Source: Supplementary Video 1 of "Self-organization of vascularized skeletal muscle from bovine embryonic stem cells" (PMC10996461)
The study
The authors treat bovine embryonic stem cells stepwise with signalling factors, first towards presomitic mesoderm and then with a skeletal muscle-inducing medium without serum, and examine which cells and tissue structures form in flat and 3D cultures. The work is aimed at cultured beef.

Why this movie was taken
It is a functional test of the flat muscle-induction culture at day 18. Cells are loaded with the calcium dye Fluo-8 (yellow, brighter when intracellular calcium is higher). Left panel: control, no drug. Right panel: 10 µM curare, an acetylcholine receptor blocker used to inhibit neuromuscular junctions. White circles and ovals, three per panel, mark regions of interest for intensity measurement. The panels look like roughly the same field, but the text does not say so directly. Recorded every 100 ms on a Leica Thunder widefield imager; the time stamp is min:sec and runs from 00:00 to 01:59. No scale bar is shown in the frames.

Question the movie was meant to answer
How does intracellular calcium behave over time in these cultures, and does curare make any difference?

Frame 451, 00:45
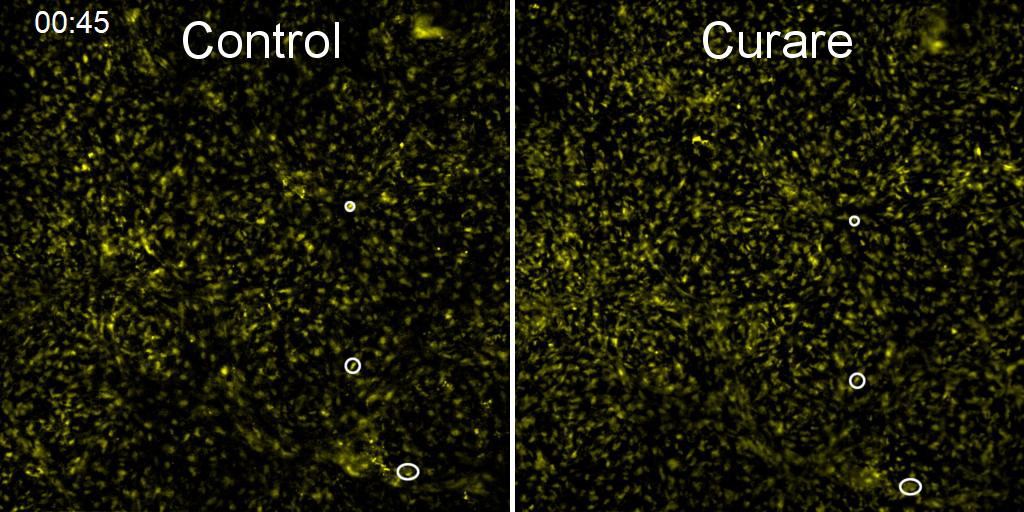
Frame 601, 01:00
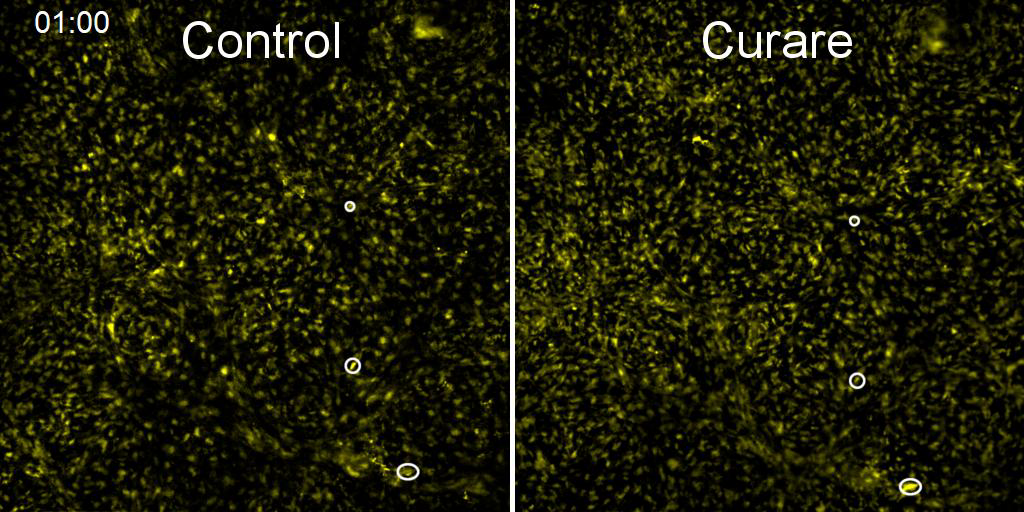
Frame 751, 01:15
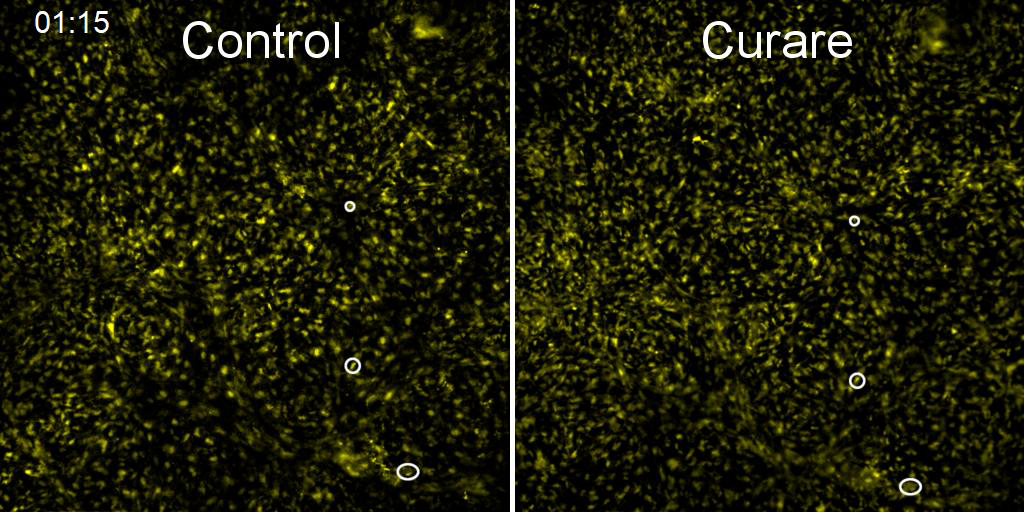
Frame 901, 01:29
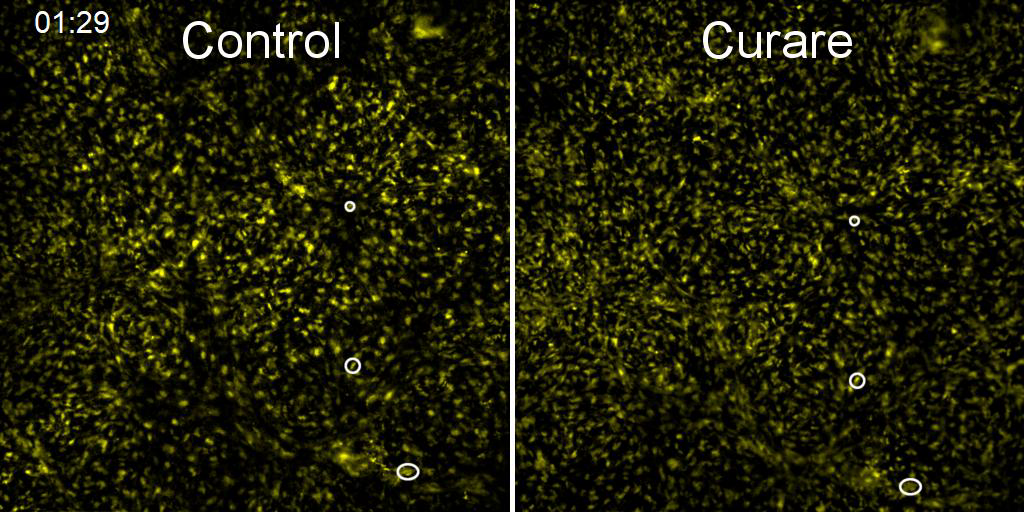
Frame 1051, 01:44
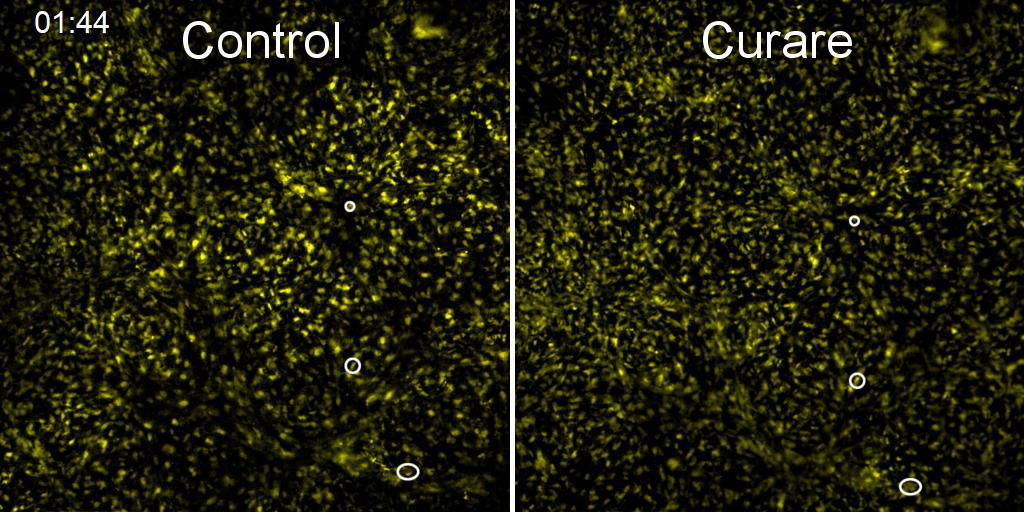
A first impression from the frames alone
Many quiet control cells brighten slowly together, with little equivalent under curare. Seen: from about 00:45 many control cells that had been at rest brighten over roughly half a minute each. They start at scattered times, with a loose left-to-right progression. The rise flattens near 01:40 and recedes slightly, while the curare sheet changes much less. Established: extracellular ATP, gap-junction coupling and IP3-driven release can recruit non-excitable cells on this time scale. Inference: most of the sheet may share a slow calcium signal separate from the fast flares the test was designed for. If it depends on acetylcholine, curare might act beyond neuromuscular contacts. The strongest alternative is a tilt or drift of the focal plane, because the far left margin and the lower clump dim while the centre brightens.

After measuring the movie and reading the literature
A slow calcium swell crosses the untreated sheet
In one recording of an untreated bovine stem-cell-derived muscle culture, 710 of 998 detected cells slowly brightened with calcium dye within two minutes, loosely from left to right, while the same field under curare barely did; curare was probably recorded second, so the drug cannot be credited.

The culture was imaged to see fast calcium flares and to ask whether curare stops them. The limits come first: there is one recording of each condition, no reference dye, no vehicle control and no blocker.

What is seen is a slow swell behind the flares. From about 25 s the untreated field brightens to 1.42 times its start near 105 s and then recedes; under curare it climbs evenly to 1.14. In control 710 of 998 detected cells gain over 40%, in curare 96 of 1,137; the contrast holds across cut-offs. A typical rise takes 46 s. Median timing moves from 63 s left of centre to 85 s at the right, but position explains only 12% of it and the left margin mostly stays out, 26 of 147 cells. This is loose recruitment, not a front, and not the whole sheet.

Is it optics? A tilting focal plane was the chief worry, and my first sharpness measure correlated weakly with brightening (0.26). I therefore repeated it without the offset that favours bright cells. Among 561 cells that gained over 1.4-fold, sharpness changed by a median factor of 0.987. A simulated refocus large enough for a 1.5-fold gain would raise it by 1.32, and 0 of 561 cells did so. The simulation is not the real microscope, but with 121 cells completing their own rise and fall, I take a real calcium rise as about 85% likely.

Does curare block it? Both panels show the same field, so the contrast is striking. But the journal version says control was imaged first and curare followed for 30 minutes. The preprint does not state the order, so for this movie it is inferred. Handling, light exposure and dye state would then change along with the drug. A rise set off by washing or by the start of imaging could fade by the second recording without any drug action. Rinsing releases ATP from most cultured cells and ATP raises calcium in myoblasts. The rough spread, 35 um/s, is of the order known for astrocyte waves, 9-23 um/s. Trigger and carrier remain untested.

The source paper does not report the swell. It counts peaks in selected cells; its only plotted slow climb is a curare cell, and no supplementary figure shows calcium. The journal version's supplementary figure on curare could not be viewed. Slow multicellular calcium recruitment is known elsewhere; a limited search found none in this tissue. Its main value is as a caution: baselines moved during the control recording.

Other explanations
1. Focal-plane tilt or drift, about 7%. For: left margin dims while centre brightens; one sharpness measure on the right moves early from 1.38 to 1.42 and correlates 0.26 with brightening. Against: that measure contains an offset that favours bright cells (my inference); an offset-free measure gives no relation (r 0.05) and a median of 0.987 in brightening cells, where refocus giving 1.5-fold would need 1.32; the same measure detected the simulated blur; outlines unchanged.
2. Global display or lamp change, under 3%: left margin falls while the rest rises, and onsets differ by cell.
3. Curare itself blocks the slow signal, about 10-15%. For: same field, 710/998 against 96/1,137. Against: one recording each, and the journal version says control first, then 30 min in curare, so drug is confounded with order, handling and light; some curare cells, including a plotted one, still rise slowly. Order for this very movie is inferred, because the preprint Methods describe loading with or without curare.
4. Slow dye conversion or temperature change: plausible for the uniform 12-14% curare ramp, poor for localised control onsets and the late decline.
5. Left margin recovering from a wave before recording: control/curare ratio 0.94-1.02 left against 0.83-0.94 elsewhere; suggestive only.

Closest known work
NEAREST: PMC5640625 (opened, passages): astrocyte calcium waves at 23 and 9 um/s through gap junctions and diffusing ATP, with patchy recruitment; same kind of intercellular spread and similar order of speed, but a point stimulus and another cell type. LEFT AS NEW: a slow recruitment in most cells of a bovine stem-cell-derived muscle-neuron sheet during the untreated baseline.
PMC13538390 (opened, passages): journal version of the same work; gives drug order, no slow rise described in what I read.
PMC5610203 (opened, passages): rinsing and medium changes release ATP from most cultured cells and mechanically induced calcium waves occur in many; likely trigger, no such sheet.
PMC4422085 (opened, passages): C2C12 reserve myoblasts respond to added ATP within 10 s, with a pannexin-dependent plateau; muscle lineage, no spatial spread, faster onset.
PMC4980486 (opened, passages): slow injury waves in fly wing discs, 0.76 um/s, InsP3R and gap-junction dependent; much slower.
PMC8346474 (opened, passages): curare blocks contraction in human sensorimotor organoids; no equivalent calcium signal in passages read.
PMC4672046 and PMC7712960 (opened, passages): stem-cell-derived neuromuscular cultures; nothing equivalent in passages read.

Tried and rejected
Frame repeats and drift: none, under 0.5 px. Puncta as calcium-insensitive references: control contrast ratios scatter 0.49-1.77, because the detector probably also took cells; unusable. Point source: R2 0.15, barely better than the plane, so no origin named. Left margin as wake of an earlier wave: weak. Control rise against brightness or rise in curare: r 0.23 and 0.10, so the same cells are not consistently involved. First sharpness measure: r 0.26 with brightening, against my reading, so repeated without an offset: r 0.05. Positive checks: simulated blur detected; circle traces recover the published fast flares.

